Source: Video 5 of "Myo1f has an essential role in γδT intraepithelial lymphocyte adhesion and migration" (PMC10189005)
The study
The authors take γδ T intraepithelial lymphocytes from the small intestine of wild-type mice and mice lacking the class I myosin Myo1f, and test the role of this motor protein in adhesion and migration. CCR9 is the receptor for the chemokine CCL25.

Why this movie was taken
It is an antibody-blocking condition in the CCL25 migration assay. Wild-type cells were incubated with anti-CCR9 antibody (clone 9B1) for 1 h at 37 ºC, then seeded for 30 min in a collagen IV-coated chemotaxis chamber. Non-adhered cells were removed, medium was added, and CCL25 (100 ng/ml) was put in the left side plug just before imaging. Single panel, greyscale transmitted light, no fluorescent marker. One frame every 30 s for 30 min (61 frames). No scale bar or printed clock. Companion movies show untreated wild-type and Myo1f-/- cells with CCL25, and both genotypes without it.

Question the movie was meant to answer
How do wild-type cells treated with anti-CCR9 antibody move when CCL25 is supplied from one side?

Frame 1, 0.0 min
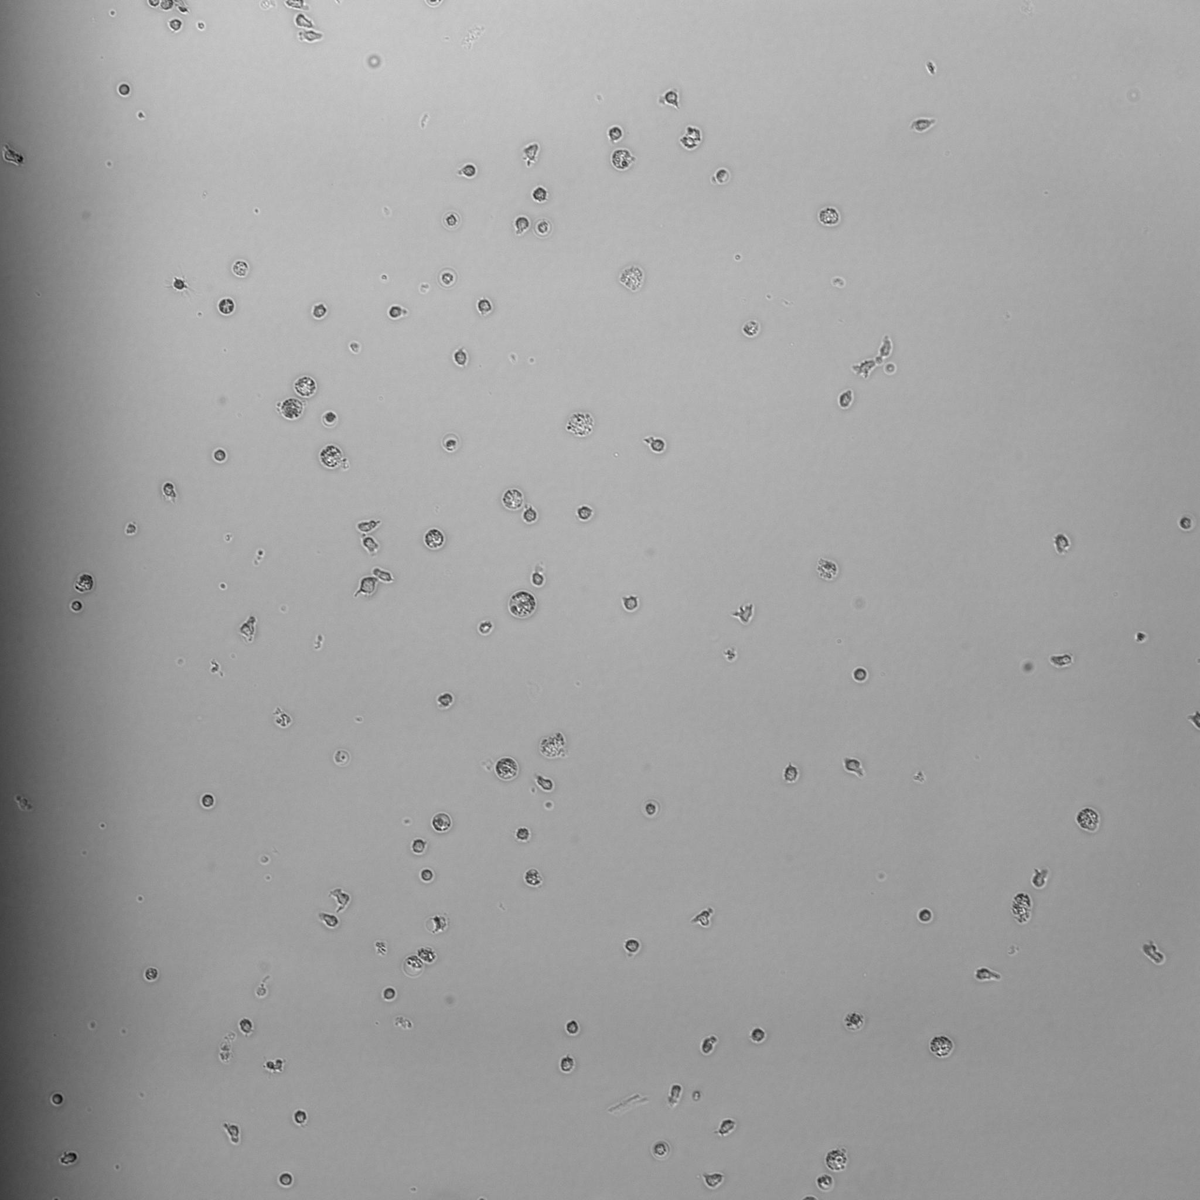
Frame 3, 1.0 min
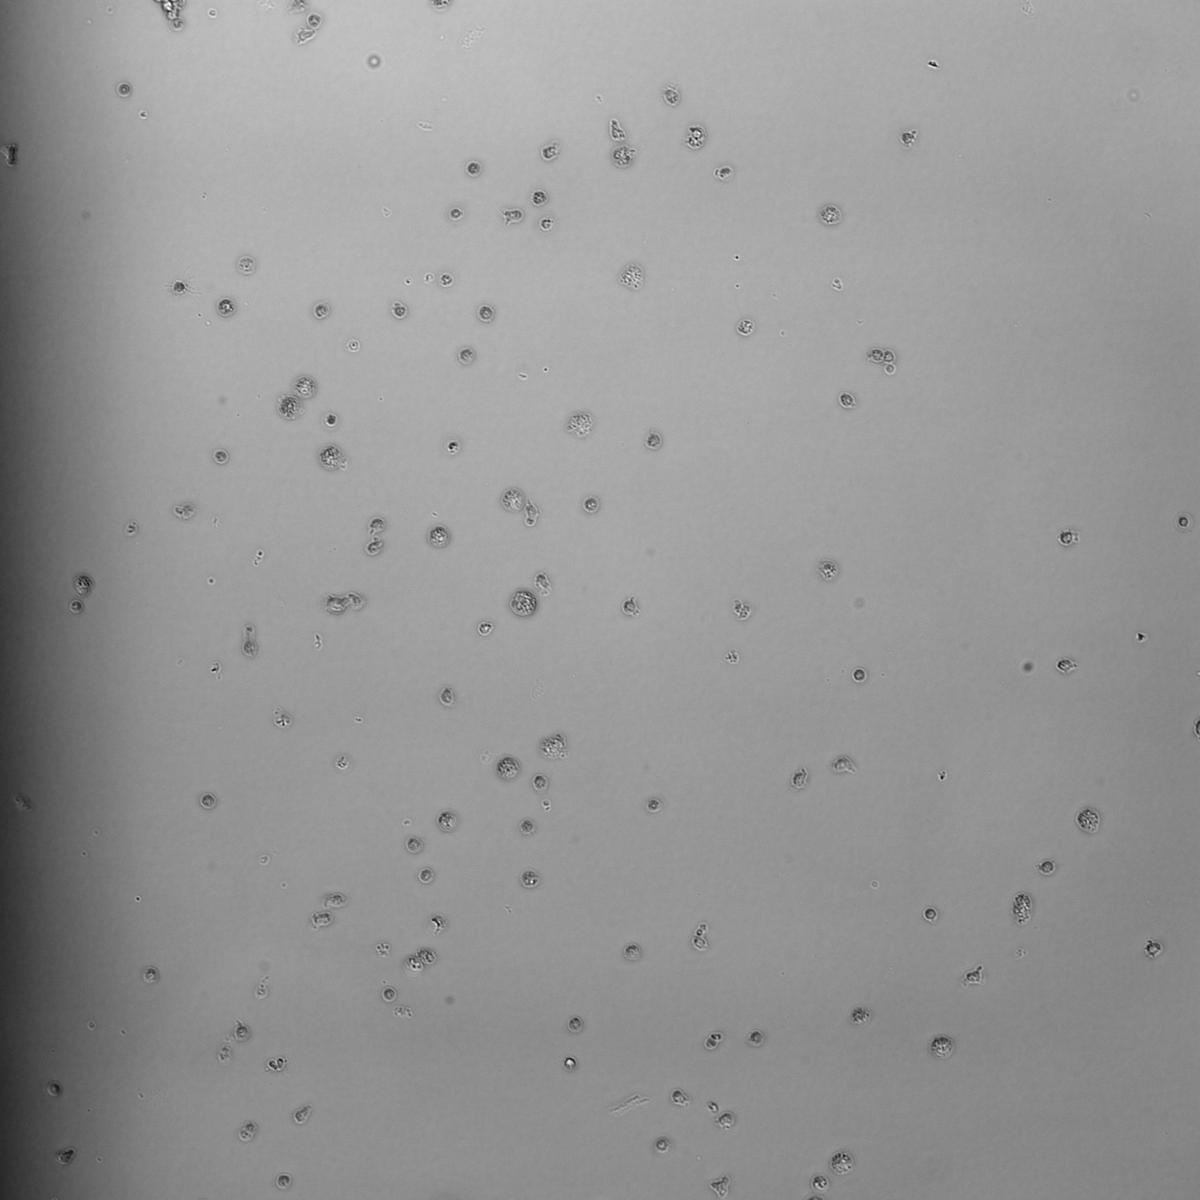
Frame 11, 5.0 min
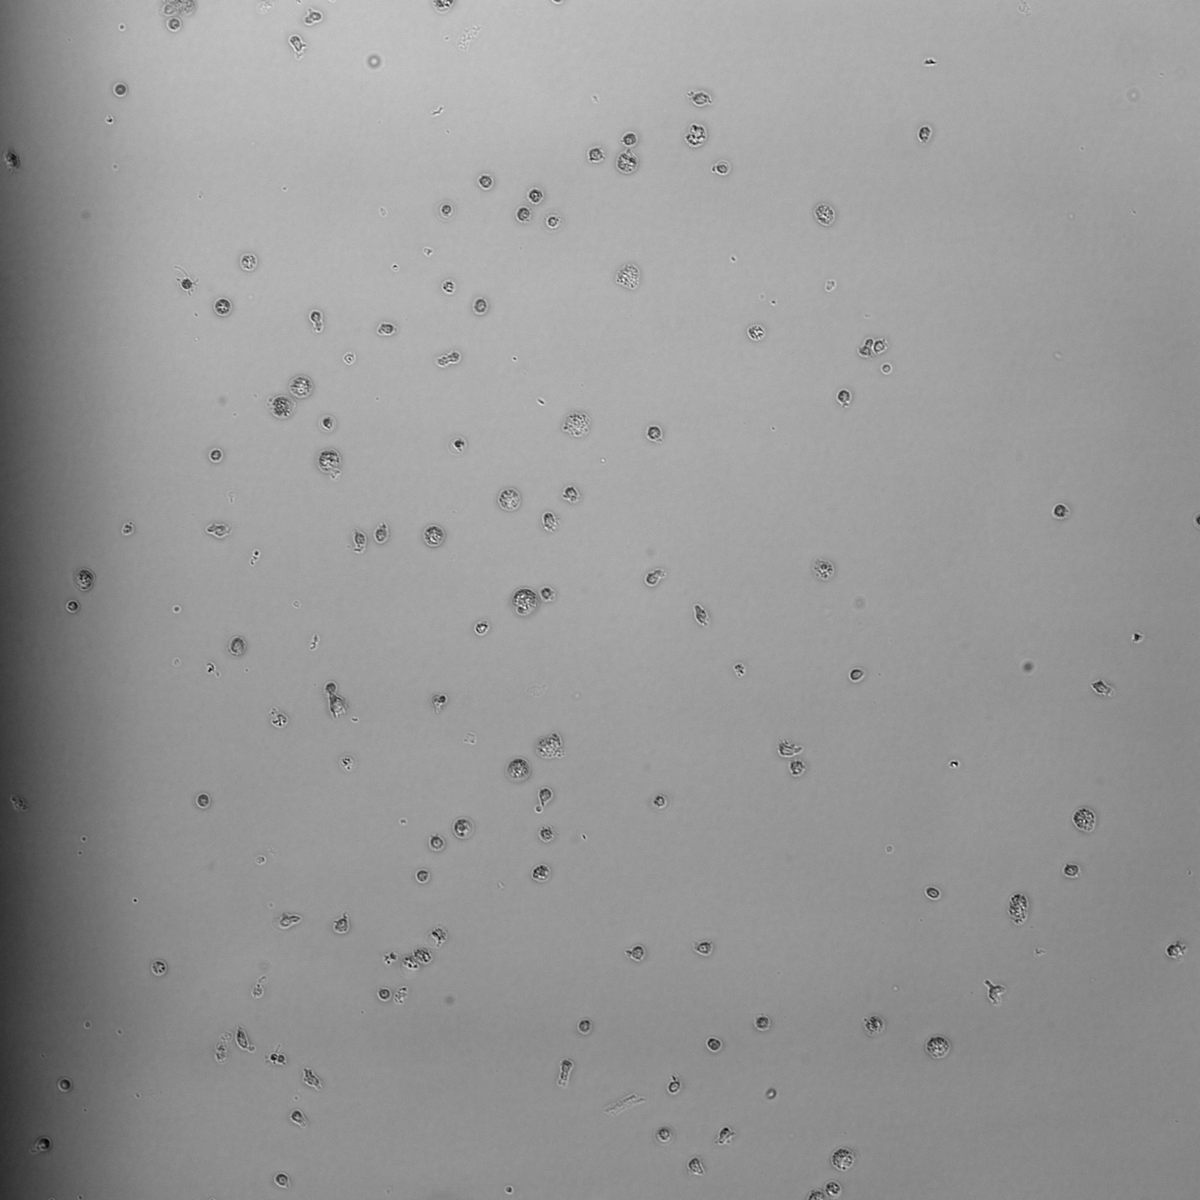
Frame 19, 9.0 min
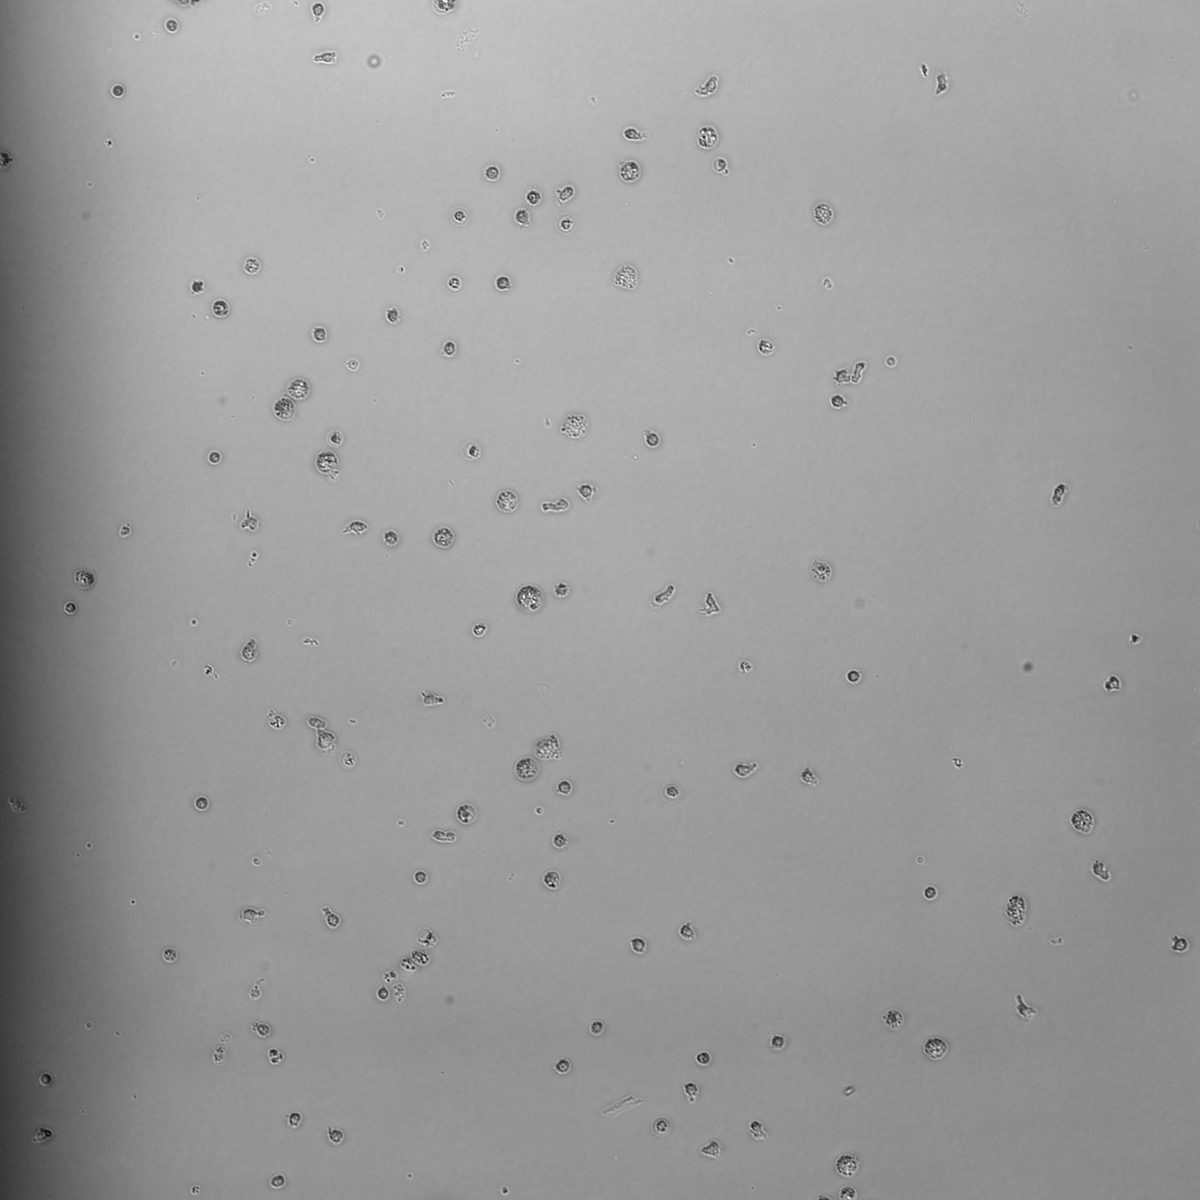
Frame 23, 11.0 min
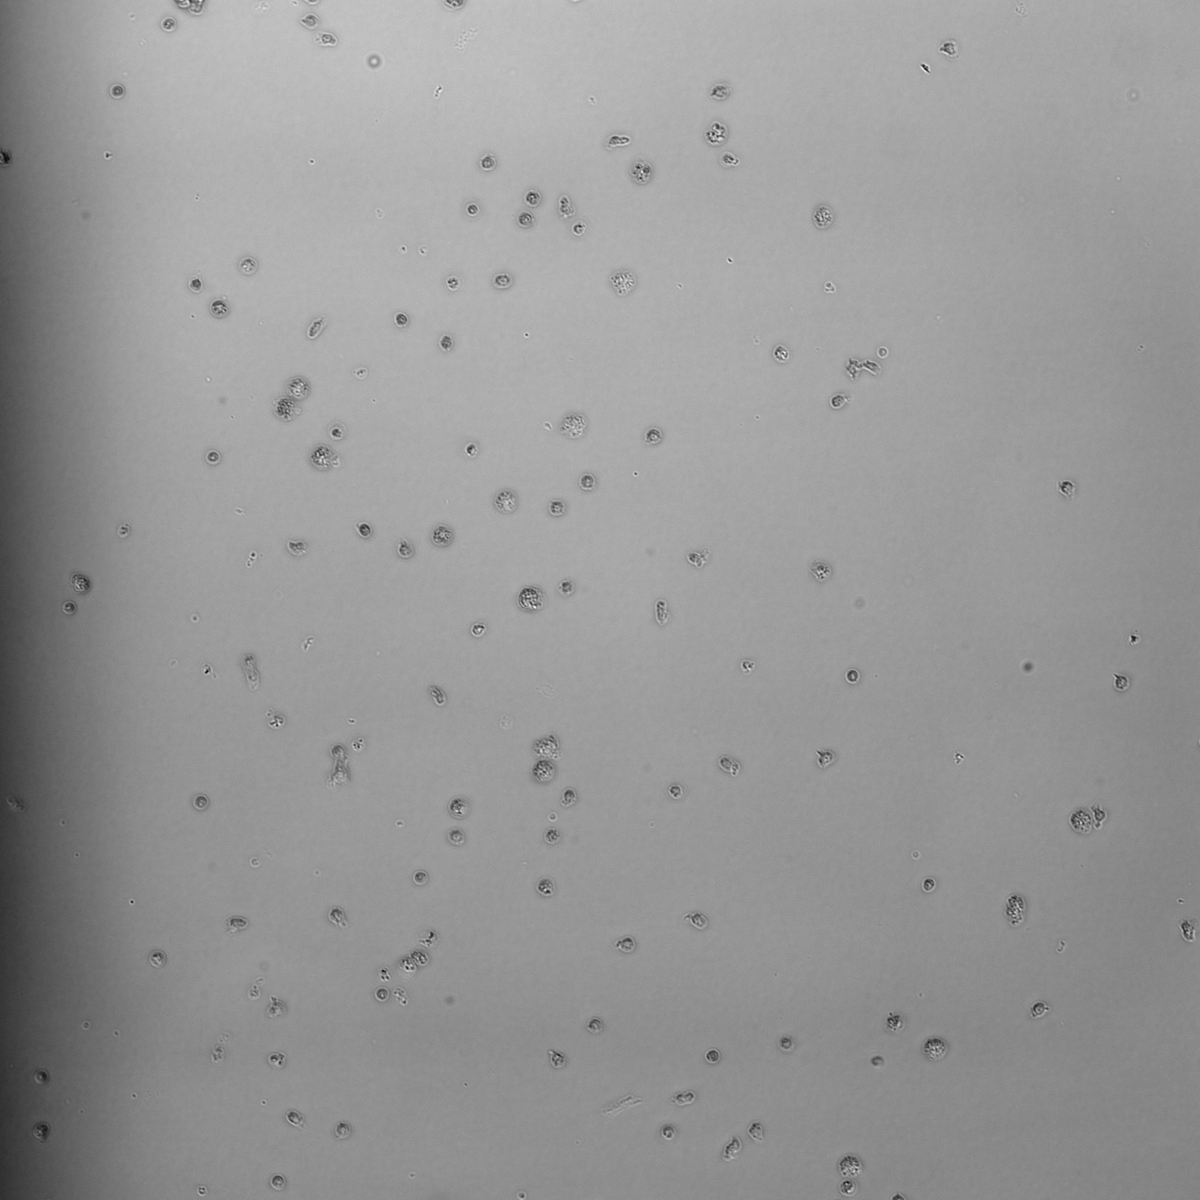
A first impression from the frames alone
Bodies that cannot crawl share a slow shift away from CCL25, so the assay's displacement readout may carry a passive bias. In the frames, 79 of 125 mobile bodies end more than about one body width away from the source and 11 toward it. Fragments, round cells and granular cells that never polarise take part. My count of the untreated wild-type companion movie found the opposite shift (102 of 106 toward), again including fragments. A direction that differs between chambers but is shared by inert bodies points to flow, tilt or unequal reservoir levels. If so, centre-of-mass displacement would mix chemotaxis with transport in every condition, including the positive control. Repulsion by CCL25 is a weaker reading because frontless fragments join in. The cause is inference.

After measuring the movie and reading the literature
Passive drift carries cells in all five movies
In 5 of 5 movies of this immune-cell migration assay, including two with no attractant, most loose bodies slide one shared way past stuck ones, and where checked (two movies) debris joins in, so slow fluid flow probably adds to what looks like migration toward or away from the chemokine.

What is missing comes first: no beads, no fixed cells, one chamber per condition, and no inert tracer identified in the WT positive control (movie 3). The claim about that movie is therefore inference.

A lymphocyte that crawls does so on its own account; debris should stay put unless something carries it. In the anti-CCR9 movie, relative to 45 bodies fixed to the glass, 57 of 61 full-length mobile tracks shift right, away from the CCL25 side, and none shift left. Among 35 tracks sorted by eye, granular bodies, fragments, always-round cells and polarising cells average +68, +53, +60 and +74 px; all 35 are positive, but 2 of 4 fragments move only 7 and 27 px. The stage drifts 19 px left, seen in stuck bodies and the wall shadow, and was subtracted.

The other movies bear on the cause. Without CCL25, with chamber walls in view, mobile bodies still slide along the channel, about 100 px in wild type and 64 px in Myo1f-/-. With CCL25, wild-type bodies go left and down (-71,+52) and Myo1f-/- bodies go down (-0.5,+59). A shared shift is present in 5 of 5 chambers, and its direction is not fixed by the CCL25 side.

Movie 4 holds one accidental tracer. A large inert strand moves (+56,+214) px over frames 6-61. Near frame 15 its sideways velocity drops from +6.7 px per frame to slightly negative, and cells do the same at about a quarter of its speed or less. Smoothed velocities correlate at 0.94 and 0.91, against shifted nulls up to 0.55. A drift-subtraction error would move both equally.

Passive transport is thus well supported in movies 1, 2 and 4, and likely in movie 5. Against it in movie 5: neighbours predict each other no better than shuffled ones, so no flow map is claimed, and tilt remains possible. In movie 3, attraction may add to flow. The driver (reservoirs, plug, bubble) is untested. Some cells crawl: polarising cells have about twice the one-step MSD of granular ones (26 versus 12 px2). This report does not show that CCL25 attraction is absent.

The source paper admits that flow 'can occur'; I found no correction. Figure 5C agrees with my vectors for wild type and Myo1f-/-, and does not for anti-CCR9. The chamber's own description names bubbles and evaporation as flow sources. This is a known kind of problem, newly measured here. Beads or fixed cells in each chamber, and a swapped CCL25 side, would settle it.

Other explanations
1. Stage or camera drift: real (-7 to -19 px in x; also -24 and -38 px in y in movies 1 and 2), but subtracted, and stuck bodies do not share the residual. About 2% as sole cause.
2. Slide tilt, bodies sliding under gravity: moves inert bodies too and cannot be excluded for movie 5 alone. Against: granular bodies are not clearly faster, and movie 4 changes x direction while y motion continues. About 12% for movie 5.
3. Repulsion by CCL25 or an antibody effect (movie 5): round cells and fragments join in, and similar order occurs without CCL25. About 4% as main cause; a small active part in polarised cells is not excluded.
4. Attraction by CCL25 (movie 3): the leftward part (205 of 214) points to the source as chemotaxis predicts, and I did not sort movie 3 by shape. The +52 px y part is not explained by it. Attraction adding to flow there is quite possible.
5. Diffusiophoresis or density flow from the chemokine: cannot explain movies 1-2. <3%.
6. Rheotaxis by live cells: may add to polarised cells, does not explain the strand. Not tested.

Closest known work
Nearest: PMC3118187 (opened at passages), the description of this chamber type. It says bubbles induce flow through the observation area, that plugs prevent evaporation flow, and that no flow is expected once sealed; intended for slow adherent cells. Same: flow as a known failure mode. Left as new: a measured shared shift in this lymphocyte data set, including the no-chemokine and positive-control movies.
PMC10189005 (source; passages): admits possible flow, no measurement or direction found.
PMC7231302 (opened at passages): flow-free device for Jurkat cells. Same concern, no such reanalysis.
PMC3001854 (opened at passages): bridge chamber whose gap is too small for flow. General.
PMC6909357 and PMC8700135: search results only, not opened.

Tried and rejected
- First tracker (region labels): timed out on all movies at once, and gave too few full tracks in dense movies 3-4 (31 and 37). Replaced by a local-peak tracker giving 124-281 full tracks per movie.
- Whole-image phase correlation as the reference: frame-to-frame sums disagree with direct registration. Replaced by glass-fixed bodies, checked against the walls in movies 1-2.
- Local versus global flow in movie 5: real neighbours do no better than shuffled ones (31 versus 32 px), so no flow profile is claimed. In movies 1-4 real neighbours do better (26-40 versus 38-66 px).
- The spike near frame 70 of movie 1 is an imperfectly corrected stage jump, and the a check net includes it. A check, frames 1-61 only, still gives +97 px.
- The reference in movie 1 rests on only 9 stuck bodies.
- First strand track (minimum correlation 0.29): repeated with a fixed template; 46 of 61 frames pass, early path less certain.
- Physical scale: wall gap (about 1106 px) and 1 mm observation width suggest about 0.9 um/px. Figure 5D distances look far larger; units not resolved.

